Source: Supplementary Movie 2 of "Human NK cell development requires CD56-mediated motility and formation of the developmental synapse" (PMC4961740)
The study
The authors purify human NK cell subsets and precursors, place them on EL08.1D2 cells, a mouse stromal line that supports NK cell development in culture, and use live confocal microscopy and cell tracking to study how the two cell types interact.

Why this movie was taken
It is part of the basic description of three blood NK cell subsets on stroma (CD56bright, CD56dim and CD56neg), one per movie. This one shows CD56dim cells, sorted from peripheral blood by flow cytometry and left on a confluent EL08.1D2 layer for about 4 h before imaging. No blocking antibody or inhibitor is described for it. The view is a single greyscale, transmitted-light-type panel with no fluorescence visible. A black dot on one cell in the first frame appears to be a manual tracking mark. The printed clock runs from 00:00 to 05:00 (min:s) over 11 frames, matching the stated 30 s interval; the full recordings lasted 30 min. The scale bar is unlabelled; the related figure uses 10 µm, so it is probably 10 µm.

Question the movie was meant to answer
How do CD56dim NK cells behave on the stromal layer over a few minutes, and do they change position or shape?

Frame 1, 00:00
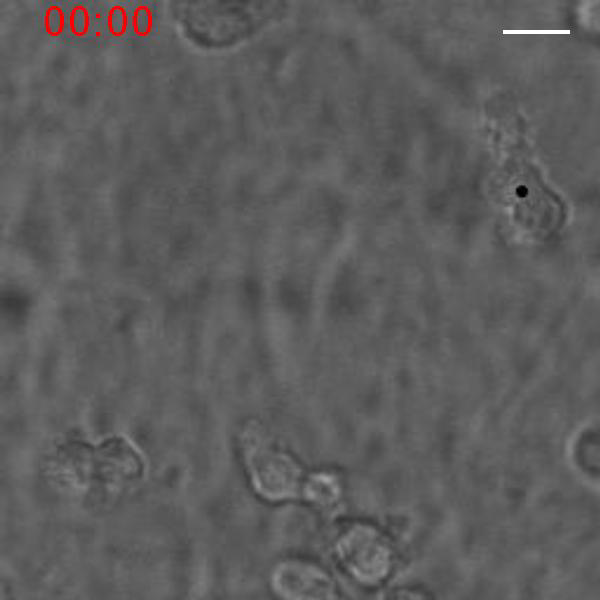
Human CD56dim NK cells, the mature, strongly cytotoxic majority of blood NK cells, lie on a living carpet of mouse EL08.1D2 stroma. The stromal cells are spread so thin that they appear only as faint streaks and folds, while the thicker lymphocytes refract light and stand out. In other work, lymphocytes crawl on such surfaces by pushing out actin-rich protrusions, gripping through integrins and retracting the rear with myosin II; this stromal line also makes the chemokine CXCL12 (PMC13564093). The recording asks whether CD56dim cells, after about 4 h of contact, use this machinery to travel or merely to change shape in place.

The population starts out mixed in shape. The tracked cell is drawn out, with a compact body at one end and an irregular, granular extension at the other, so it is already polarised and probably adherent. A pear-shaped cell tapers to a narrow process and touches a small, refractile round body, which could be a bleb, a fragment or a separate small cell. Another cell is pinched into two lobes, or is two cells in contact. Others are rounder, suggesting weaker spreading. A still cannot show which end leads, or whether any cell is moving.

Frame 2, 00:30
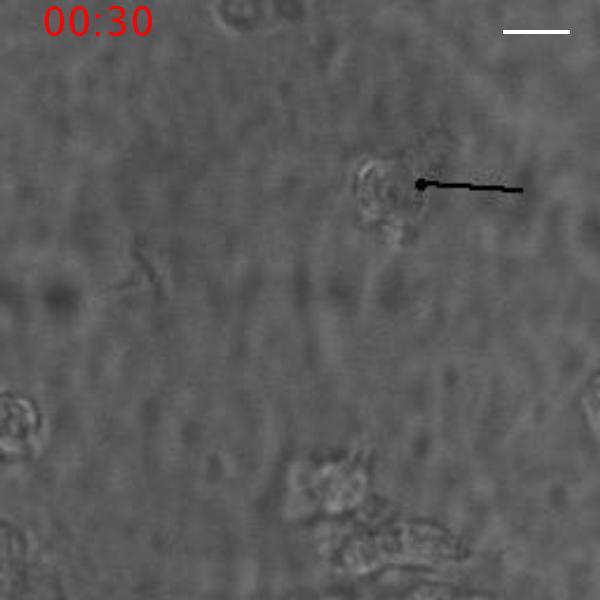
CD56dim cells are travelling across the stroma as well as reshaping. The tracked cell's trace spans about 15 µm in 30 s, if the bar is 10 µm. The stromal folds shifted about 7 µm the opposite way, so the field was displaced and the cell's path over the stroma was longer, at least 20 µm. That is fast for a crawling lymphocyte, and linking the cell across such a jump relies on the authors' tracking.

The cell's body is now broad, with a smooth arc facing its direction of travel. Its long granular extension has faded to a dim patch that lies off the flank and slightly behind, so it has probably thinned, been partly drawn in or gone out of focus. The earlier long axis therefore did not predict the path; actin protrusion has probably been redirected.

Behaviour varies. The bilobed cell has left its site, perhaps becoming the cell now at the field edge, while the cluster near the pear-shaped cell stays close to its stromal position but ruffles and elongates. That suggests remodelling without much net travel.

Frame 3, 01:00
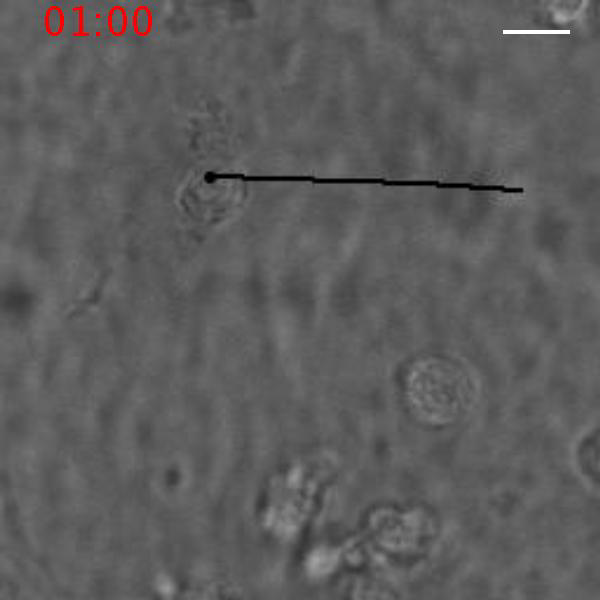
The tracked CD56dim cell keeps going on nearly the same heading, so its direction is persisting. Its trace grows by about 31 µm if the bar is 10 µm. This time the stromal folds shift about 7 µm the same way, leaving roughly 20–25 µm over the stroma in 30 s. In other work, primary human NK cells averaged about 1 µm/min on this stromal line (PMC13564093), and resting blood NK cells about 3 µm/min even in directed runs (PMC4170134). Loose attachment, flow, or frames spaced further apart than the printed clock are therefore serious alternatives to very fast crawling.

The cell has contracted into a compact body, losing its broad arc. A granular patch about 9 µm long projects from the same flank as its original extension, at right angles to the path. It is probably that extension, still attached and carried sideways with the cell, rather than a leading protrusion.

A round, smooth cell has entered, probably the one previously at the field edge; if so, it too is mobile, although hardly polarised. The lower cluster stays largely with the stroma: its elongated cell has rounded up and a narrow neck now links it to a small refractile body, consistent with local contraction and retained adhesion.

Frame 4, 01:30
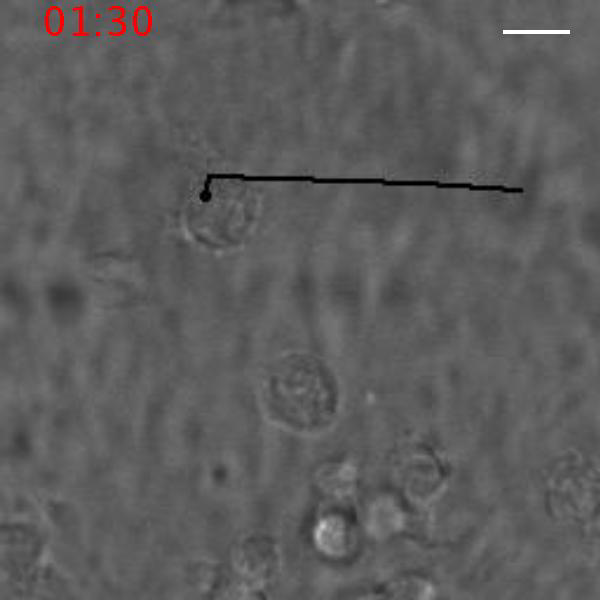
The tracked CD56dim cell has slowed sharply. Its trace advances only about 3 µm and appears to kink, but the stromal folds shifted about 7 µm against its earlier heading. Over the stroma the cell still advanced roughly 7–8 µm (10 µm bar), only about 20° off its previous course, so most of the apparent turn is field displacement. That is near 15 µm/min, a speed activated human T cells can reach in bursts (PMC3428288) but still high for an NK cell. Its body is rounder and the granular patch on its flank has become fainter, probably because the extension was partly withdrawn or left focus.

The smooth round cell, if it is the same one, moved about 28 µm over the stroma without an obvious front or tail. Its speed and shape keep weak adhesion or passive displacement plausible; the two cells' unequal movement argues against uniform flow alone, although both travelled the same way.

The lower cluster has rearranged: the neck is no longer visible, and separate refractile round bodies lie beside a rounded cell. My earlier reading of retained adhesion there was too strong, although individual identities are uncertain.

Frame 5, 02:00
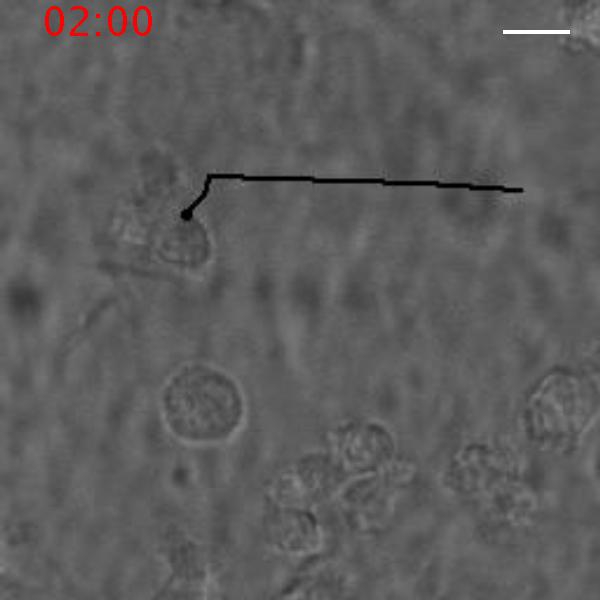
The tracked CD56dim cell is now reshaping more than travelling. Its trace lengthens by about 4 µm, but the stromal folds slid about 6 µm in its original direction of travel, so over the stroma it moved only about 3–4 µm (10 µm bar), sideways or slightly back from its first heading. Its fast, directed phase has given way to a slow one. Granular lobes now lie beside the smaller rounded body, on the side of its former heading; probably it is extending fresh actin-rich protrusions while testing a new front, although a thin neighbouring cell could look similar.

The smooth round cell still covers about 9 µm over the stroma, with no visible front or tail, so weak attachment or passive displacement remains plausible.

In the lower cluster, the refractile bodies have given way to several textured, irregular cells in contact. Renewed spreading would fit, but a focus shift could also explain this, which weakens any claim that the earlier round bodies were fragments.

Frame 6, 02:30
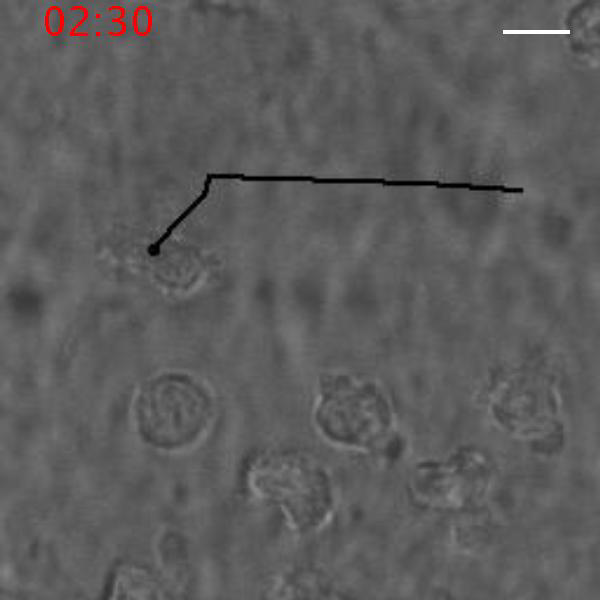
The tracked CD56dim cell is crawling slowly on its new heading. The stroma shifts by less than 1 µm, so the motion is the cell's own: its trace lengthens about 7 µm (10 µm bar), but the compact body moves only about 3-4 µm. The track mark now sits between the body and a faint granular veil on the side it is turning toward. Probably a thin actin-rich protrusion advances first, with the body lagging.

In the lower cluster, at least one cell has pulled clear of its neighbours. It now has a lobed, ruffled margin and a small dark knob at the opposite end, as does the cell nearest the far edge. Such knobs could be trailing uropods, though attached debris is possible.

The round cell has slowed to about 4 µm. It and the two cells on the far side all shifted roughly 4-6 µm the same way over nearly stationary stroma, so some shared passive displacement remains possible.

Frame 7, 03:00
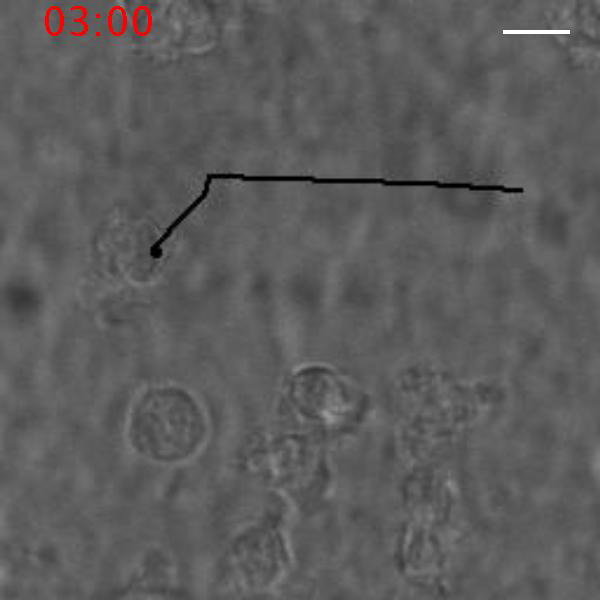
The tracked CD56dim cell is completing a step. Its compact body has moved about 6 µm (10 µm bar) into the area of the granular veil, and irregular granular lobes now lie beyond it. The stroma shifted by less than 1 µm, so this is the cell's own advance. The track mark barely moves, probably because it followed the centre of the whole cell while the body caught up. This supports protrusion first, then myosin-driven drawing-in of the body.

In the lower cluster, the ruffled cell has advanced about 5 µm away from its dark knob, which followed behind, strengthening the uropod reading. Its front edge is now a smooth arc. The neighbour nearest the far edge has probably spread into a flatter, granular shape displaced by about 12 µm, although its identity is uncertain.

The round cell shifts only 2–3 µm, in a different direction and without visible polarity. These diverging paths weaken shared passive displacement and favour independent crawling, at least for the polarised cells.

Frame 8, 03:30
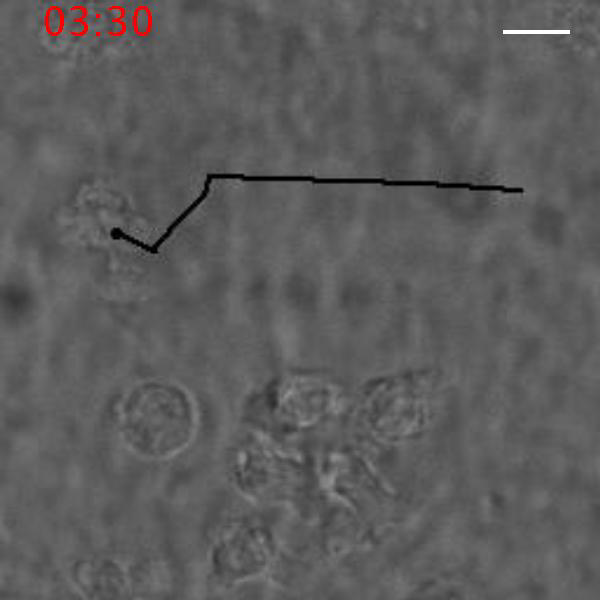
The tracked CD56dim cell has turned again, by roughly 70°, back toward its first heading. Its trace lengthens by about 6 µm (10 µm bar) while the stroma shifts less than 1 µm, so nearly all of this is the cell's own movement. The compact, smooth-edged body has given way to a broad, granular, lobed shape, with a fainter patch left on the side it had been heading for. Probably competing actin-rich lobes formed, one took over as the front, and the body flattened into it.

In the lower cluster, cells have drawn closer: the granular outer cell has become more compact and moved about 4 µm toward the others. Its ruffled neighbour has lost its smooth arc, and a dark patch now lies on the flank opposite the former knob, so my uropod reading is weaker, though cell identities are uncertain.

The round cell barely moves over the stroma. Flow should displace a weakly held cell most, so the others' movement looks active.

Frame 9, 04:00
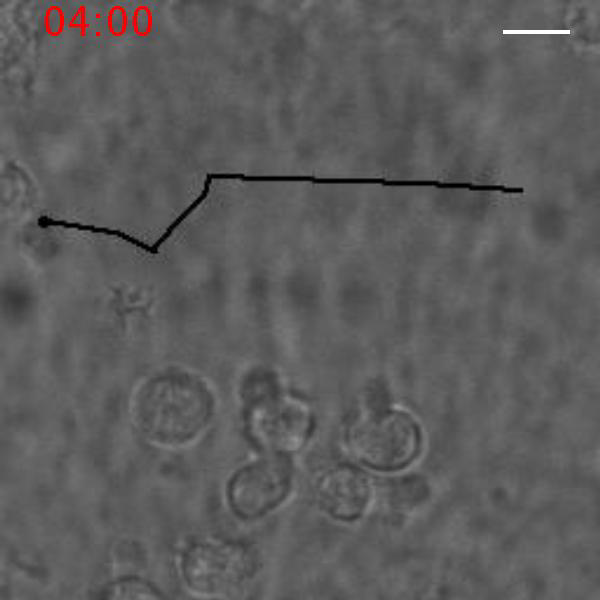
The tracked CD56dim cell has re-entered a fast phase. Its trace grows by about 11 µm (10 µm bar) over nearly stationary stroma, roughly 22 µm/min, and its body probably went further, since the mark now trails behind it. Drift cannot explain this run. The body lies on the side where the main lobe formed last interval, so that lobe probably did become the new front. On the printed clock this is a burst well above the average speeds reported for NK cells. The broad, lobed shape is gone, leaving a compact, partly cropped body at the field edge. A small branched structure lies near the former faint patch. It could be a retraction fibre or shed membrane, but thin, changing lines have appeared at about this stromal site since 00:30, before the cell arrived, so a ruffling edge of the stroma or of another thin cell is at least as likely.

In the lower cluster, textured, spread cells have become smoother and rounder, one linked by a narrow neck to a pear-shaped neighbour. Cortical myosin contraction and weaker spreading would fit, although focus may contribute. Two cells carry dark knobs on the sides roughly opposite their 4–5 µm displacement, and one knob stayed almost in place as the body moved. That partly restores the uropod reading, though the knobs could be small attached cells.

The round cell shifts only about 3 µm.

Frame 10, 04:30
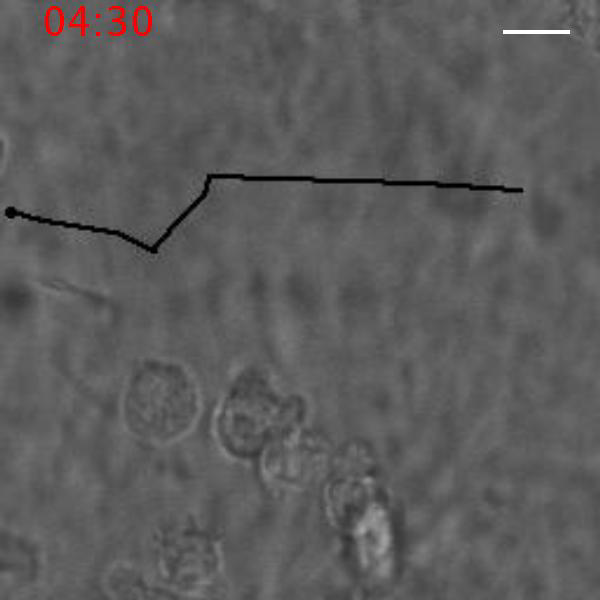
The tracked CD56dim cell is leaving the field on the heading it chose a minute ago. Its trace gains about 5 µm (10 µm bar) over stationary stroma, but the mark has reached the field edge and no cell lies under it; only a sliver nearby may belong to the cell. Neither its speed nor its shape can be judged any longer. At the site of the branched structure there is now a thin streak about 11 µm long. Because lines of this kind have come and gone at about the same stromal site since 00:30, a moving edge of stroma or of another thin cell fits better than a retraction fibre left by the tracked cell.

The lower cluster has rearranged strongly within 30 s. Its cells now form a touching chain: one is broad with a side knob, its neighbour is textured and spread, and an elongated, highly refractile body lies at the far end. That body may be the former smooth, knobbed cell, now thicker or partly lifted off the stroma. With identities this uncertain, the knobs do not reliably mark uropods.

A cell below now bears short spikes, probably actin-rich protrusions. The round cell moves only about 2 µm.

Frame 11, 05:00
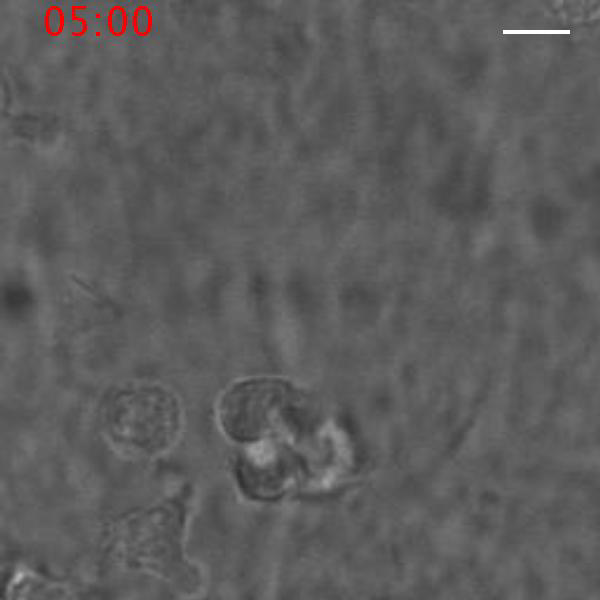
The CD56dim cells of the lower cluster have pulled together: within 30 s the touching chain has folded into a compact group of about 22 µm (10 µm bar), over nearly stationary stroma. The refractile body now lies about 14 µm away, against its neighbours, if it is the same cell. Active crawling with cell-cell adhesion would fit, although identities are uncertain. The uppermost cell has become smooth and its side knob is no longer distinct, so that knob was transient or is now hidden.

Below, the spiky cell has probably spread into a broad, granular shape with two blunt processes and a concave edge between them, as expected of a cell anchored at two points under cortical tension.

The tracked cell's mark and trace are gone, presumably because it left the field; a faint granular patch at that edge could be part of it. The thin streak has shortened and pivoted but stays at its stromal site although the tracked cell has gone, which again suits a ruffling edge of stroma or of another thin cell. The round cell moved about 4 µm, still unpolarised.

Over five minutes on the printed clock, CD56dim cells changed both position and shape, but unevenly.

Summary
CD56dim NK cells on EL08.1D2 stroma alternated between travelling, turning and reshaping in place. Known lymphocyte machinery would explain this: actin pushes out a front, integrins grip and myosin II draws in the rear, but none of these molecules was visualised.

The tracked cell covered about 46 µm of trace by 01:00, moving at right angles to its granular extension, which stayed on one flank and grew fainter. It slowed at 01:30 with little change of heading over the stroma, turned at 02:00 and then moved in short steps; between 02:30 and 03:00 its body moved into a granular veil lying ahead. It broadened and turned back at 03:30, sped up at 04:00, and left the field at 04:30–05:00. A round, apparently unpolarised cell moved far early but little after 02:30. The lower cells separated, rounded, spread and touched again, forming a compact group by 05:00.

The stroma shifted to and fro by 6–7 µm in each interval until 02:00, then was nearly still, so the later movements are the most securely the cells' own. Distances assume a 10 µm bar.

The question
Yes: CD56dim cells changed both position and shape. The movie answers this clearly in kind, but only partly in amount. Between 00:00 and 04:00 the tracked cell was displaced about 72 µm over the stroma, near 18 µm/min on the printed clock. Shape change shows at 00:30, 02:30–03:30 and, in the lower cells, 04:00–05:00. Motility was uneven: the round cell was almost stationary from 02:30 to 04:00.

That speed is far above published averages for human NK cells: about 1 µm/min on this stromal line (PMC13564093) and 1.6 µm/min for resting blood NK cells in microwells (PMC4170134). The tracked cells in the companion CD56bright and CD56neg movies, which run for 61 frames to 30:00, also move far more slowly. This may be an unusually fast cell, or passive displacement may have helped early on. It is also possible that these 11 frames were taken about 3 min apart, which would fill a 30 min recording and give about 3 µm/min; the movie cannot settle this. One tracked cell, sparse sampling and uncertain identities cannot give a population rate, a cause, or a secure comparison with other subsets.

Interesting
1. The tracked cell switched between fast, straight runs and slow turning phases with lobed shapes. This could be a search pattern in which competing protrusions reset polarity. Confidence is moderate for the switching, low for the mechanism and for absolute speeds. Checking the original time stamps, then imaging LifeAct-labelled cells every 2–5 s with Arp2/3 or myosin II inhibited, would test it.

2. The round cell went from about 28 µm in one interval to near arrest without a visible front. It may have been weakly attached and then gained adhesion, or it may be two different cells. Confidence is low. Membrane-labelled 3D imaging, controlled flow and LFA-1 blockade, with viability and lineage markers, would separate these.

3. Lower cells repeatedly touched and parted, ending as a compact group at 05:00. They could be adhering to each other, sharing a favourable stromal site, or meeting by chance. Confidence is good for the grouping, low for its cause. Sparse two-dye labelling, contact-time analysis against simulated random tracks, and integrin blockade would help, as would labelling the stromal cells.

